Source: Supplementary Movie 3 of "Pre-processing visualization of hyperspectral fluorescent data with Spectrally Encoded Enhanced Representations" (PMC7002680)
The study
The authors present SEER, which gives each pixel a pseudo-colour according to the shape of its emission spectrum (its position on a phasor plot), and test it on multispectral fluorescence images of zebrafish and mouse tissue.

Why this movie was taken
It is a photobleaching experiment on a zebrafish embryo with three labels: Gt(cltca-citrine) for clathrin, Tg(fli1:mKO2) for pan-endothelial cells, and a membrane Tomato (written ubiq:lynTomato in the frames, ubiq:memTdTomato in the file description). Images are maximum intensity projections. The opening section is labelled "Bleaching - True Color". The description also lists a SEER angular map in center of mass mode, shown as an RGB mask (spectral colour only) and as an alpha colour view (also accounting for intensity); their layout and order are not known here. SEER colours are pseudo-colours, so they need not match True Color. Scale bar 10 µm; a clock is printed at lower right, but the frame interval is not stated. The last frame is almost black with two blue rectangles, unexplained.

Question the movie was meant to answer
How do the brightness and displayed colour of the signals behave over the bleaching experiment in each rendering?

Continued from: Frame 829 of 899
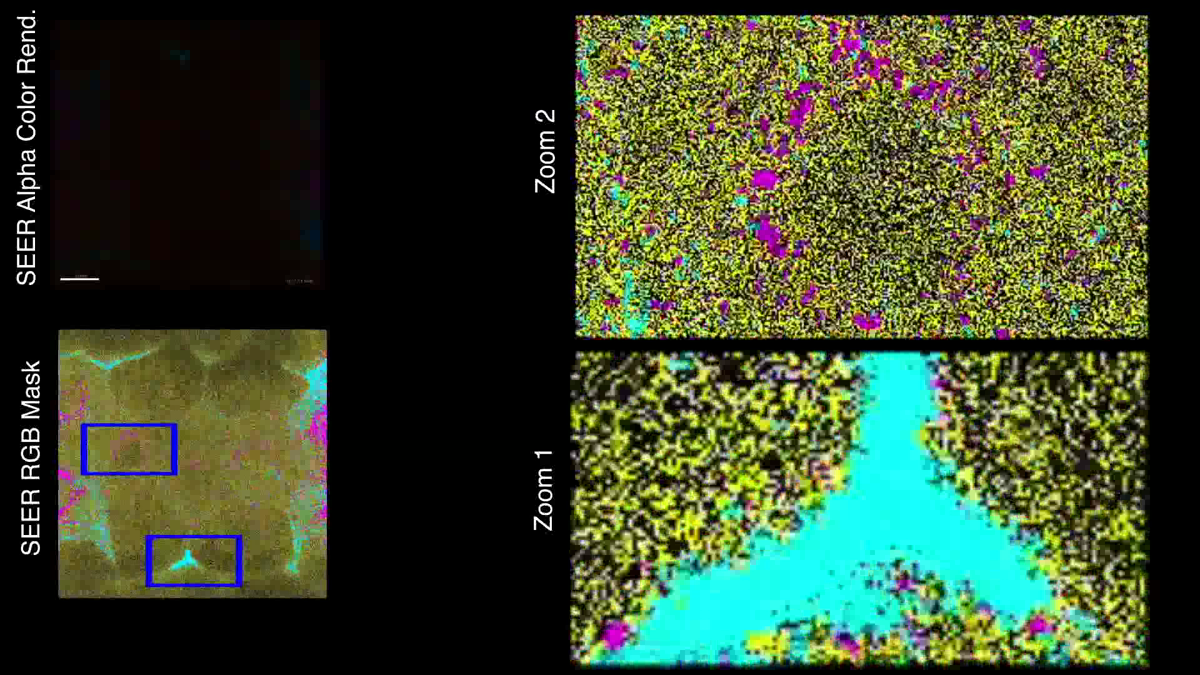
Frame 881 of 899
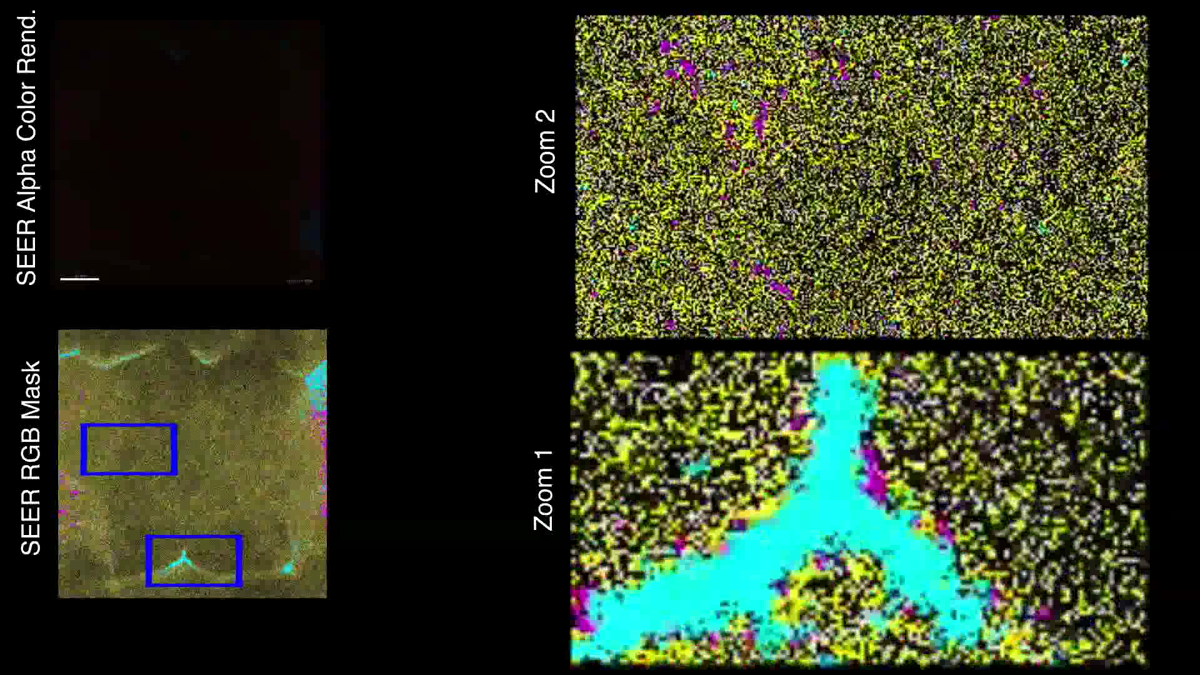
Bleaching now takes the enlarged cell's perinuclear citrine to the detection limit, while Lyn-Tomato at the three-way junction still holds enough signal to be identified. The collar's upper-left arc breaks up within the first third, and most later frames show only scattered flecks. Those that reappear there at the end, after almost none, fit flicker in a remnant pool better than fresh clathrin. The nucleus's darker patch weakens steadily, until the surrounding cytoplasm is only a few percent above it.

The junction's stem thins by roughly a third as its dimmer flanks fail. Stem, branch point and right arm shift together by about 1 µm, so the arm's apparent shortening here is mostly drift. Clathrin-class patches beside them keep changing place and cannot be followed as endosomes.

Marginal Tomato on the left disappears, whereas the right-hand patch survives. At about 14.5 min, Tomato class suddenly expands at a contact at the opposite edge, at a corner junction and beside the Y, then shrinks again from about 18 min. Bleaching alone cannot produce that gain. Because several contacts step up at once while the central cells keep fading, a small depth change exposing less-bleached membrane is likelier than resupply.

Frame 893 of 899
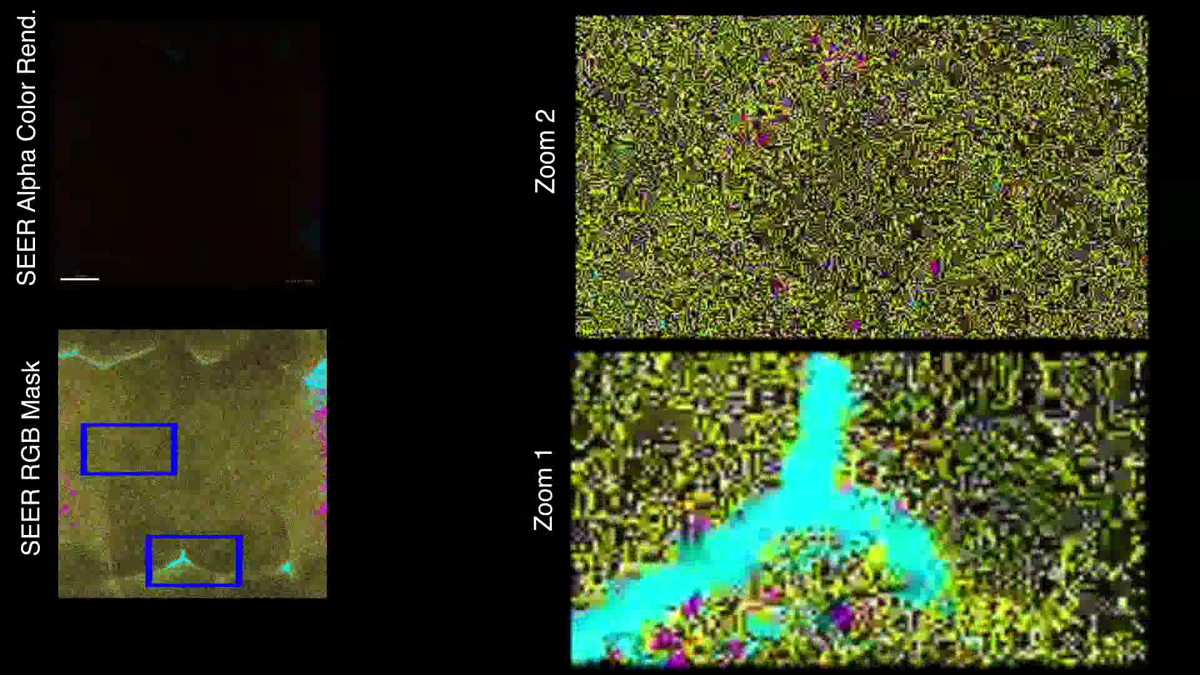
The sheet is still in its slow bleaching tail, with Lyn-Tomato at a few contacts and citrine at the lateral edges as the main signals left to identify. At the three-way junction, the right-hand arm holds its length, with flicker, for about half the interval, then shortens by roughly 0.5-0.7 µm and does not regain it. The left arm and stem persist, and the branch point shifts only a few tenths of a micrometre. Local exhaustion of Tomato at the dimmer end therefore explains the loss better than drift alone or contact remodelling. The filled angles beside the branch point also narrow. The arm's final patchiness may be partly compression.

Around the enlarged nucleus, citrine flecks recur mostly where the collar's upper-left arc lasted longest, consistent with a remnant Golgi or endosomal pool at the detection limit. The nucleus also reappears as a faint darker patch, so the cytoplasm still holds slightly more residual signal.

The contact at the sheet's opposite edge shows only a trace of the Tomato class and no further gain, giving no sign of continuing resupply.

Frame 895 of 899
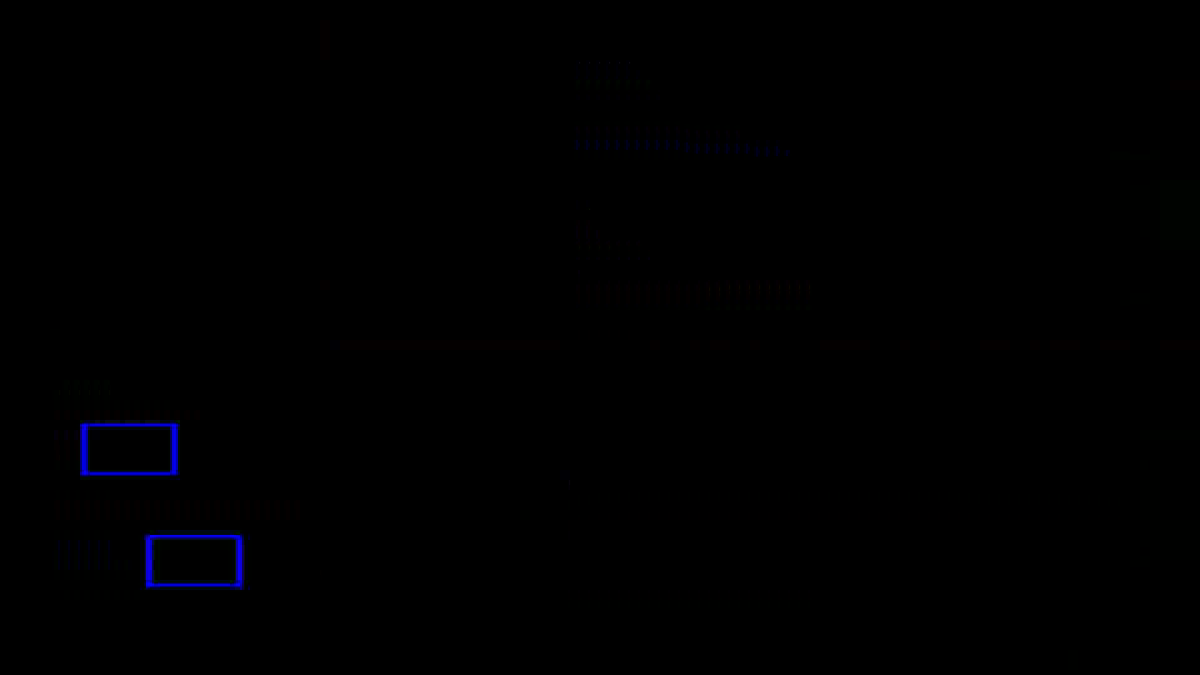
The tissue itself shows nothing new here, because the image panels have ended and only the two boxes that marked the enlarged nucleus and three-way junction remain. Lyn-Tomato at the junction was still clearly identifiable just before, and it vanishes together with the background speckle and the panel labels. Bleaching, which had worn the junction down slowly, cannot do that in one step, so this blackness is not a final loss of label or cell death.

The last readable state is therefore the slow tail. Citrine flecks sit near the former perinuclear collar and at the lateral edges, Lyn-Tomato persists at a few contacts, and the enclosed central cells show no refilling. That fits bleaching of proteins in a sheet that largely keeps its architecture, but it does not show whether clathrin traffic continued. Resupply from unscanned cytoplasm and membrane, lower light dose and different depth also remain unseparated as reasons for the marginal survivors; a dark pause followed by re-imaging could test for resupply.

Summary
This is a sheet of epithelium, probably outer skin, in a living zebrafish embryo. Clathrin-citrine gathers in perinuclear collars, probably Golgi and endosomal pools, and in scattered puncta. Lyn-Tomato coats the membrane and is brightest at cell contacts. No vessel-like mKO2 domain appears.

Repeated excitation bleaches these labels while the tissue largely keeps its architecture. By 18 s, Tomato loses about a quarter to a third of its signal over most of the sheet while perinuclear citrine is nearly unchanged, and some clathrin clumps have regrouped. Both labels lose most of their fluorescence within about 2-3.5 min, small clathrin puncta fading first. Central collars are nearly gone in intensity by about 9 min, though the mask still identifies one arc to about 12 min. Citrine in cells at the lateral edges lasts to 17-20 min. Tomato at the upper three-way junction fades more slowly than at an interior junction, but it fades from the start. At about 14.5 min Tomato steps up briefly at several outlying contacts, probably through a small depth change. From 20 to 22.6 min a slow tail remains, without visible refilling of central cells. Junctions drift the same way by up to about 2 µm. Later returns of bright cells are replays, not recovery, so vesicle traffic and cell health late on remain unknown.

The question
Partly answered. In True Color, both labels fade almost to black (frames 1-149). The intensity-weighted SEER view darkens too, most steeply in the first minute (303-451). The mask ignores brightness: perinuclear citrine and junctional Tomato keep their classes when True Color looks nearly black, then break into speckle as signal runs out (201, 301; enlarged in 595-893). Class is not constant everywhere, however. In the first minute the clathrin class grows from about 22% to 31% of the mask while the Tomato class falls from 54% to 37%, most likely because Tomato fades faster, although a shifting centre-of-mass map could contribute. The mask therefore reports spectral balance, not protein amount. In the held section (453-593) the two SEER views come from different moments, about 1.2 min apart, and should not be compared directly. mKO2 cannot be assessed, no bleaching curves are shown, and the brightest junction starts at the display's ceiling.

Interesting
Citrine outlasts bleaching in cells cut by the lateral scan borders, but not in enclosed cells. Unbleached cytosolic clathrin may exchange into the scanned area. Confidence is low to moderate, because dose or depth could differ there, and drift may have carried less-exposed tissue in at the right. Bleach half of one cell, then all of another, and re-image after a dark pause.

Lyn-Tomato persists at the upper three-way junction while an interior junction fades early: by about 3.3 min they have lost roughly a third and 70% of displayed brightness. Membrane beyond the scan may resupply it, or the site may be membrane-rich or less exposed. The difference is clear, its size uncertain because of the display ceiling, and its cause unknown; the 14.5 min step shows that depth matters. Rescan with this junction centred, mapping dose and depth, and measure lyn-Tomato recovery.

The perinuclear collar fails unevenly: its right side goes at about 8 min and its upper-left arc, which is lower left in True Color because the mask is inverted, at about 12 min. Starting citrine predicts this only weakly, since another arc as bright at first failed about 3 min sooner. Local exchange, dose or depth could each contribute. Confidence is low, from one cell and replays of one recording. Image many cells in 3D with Golgi and endosome markers, and compare arc survival with starting intensity and depth.

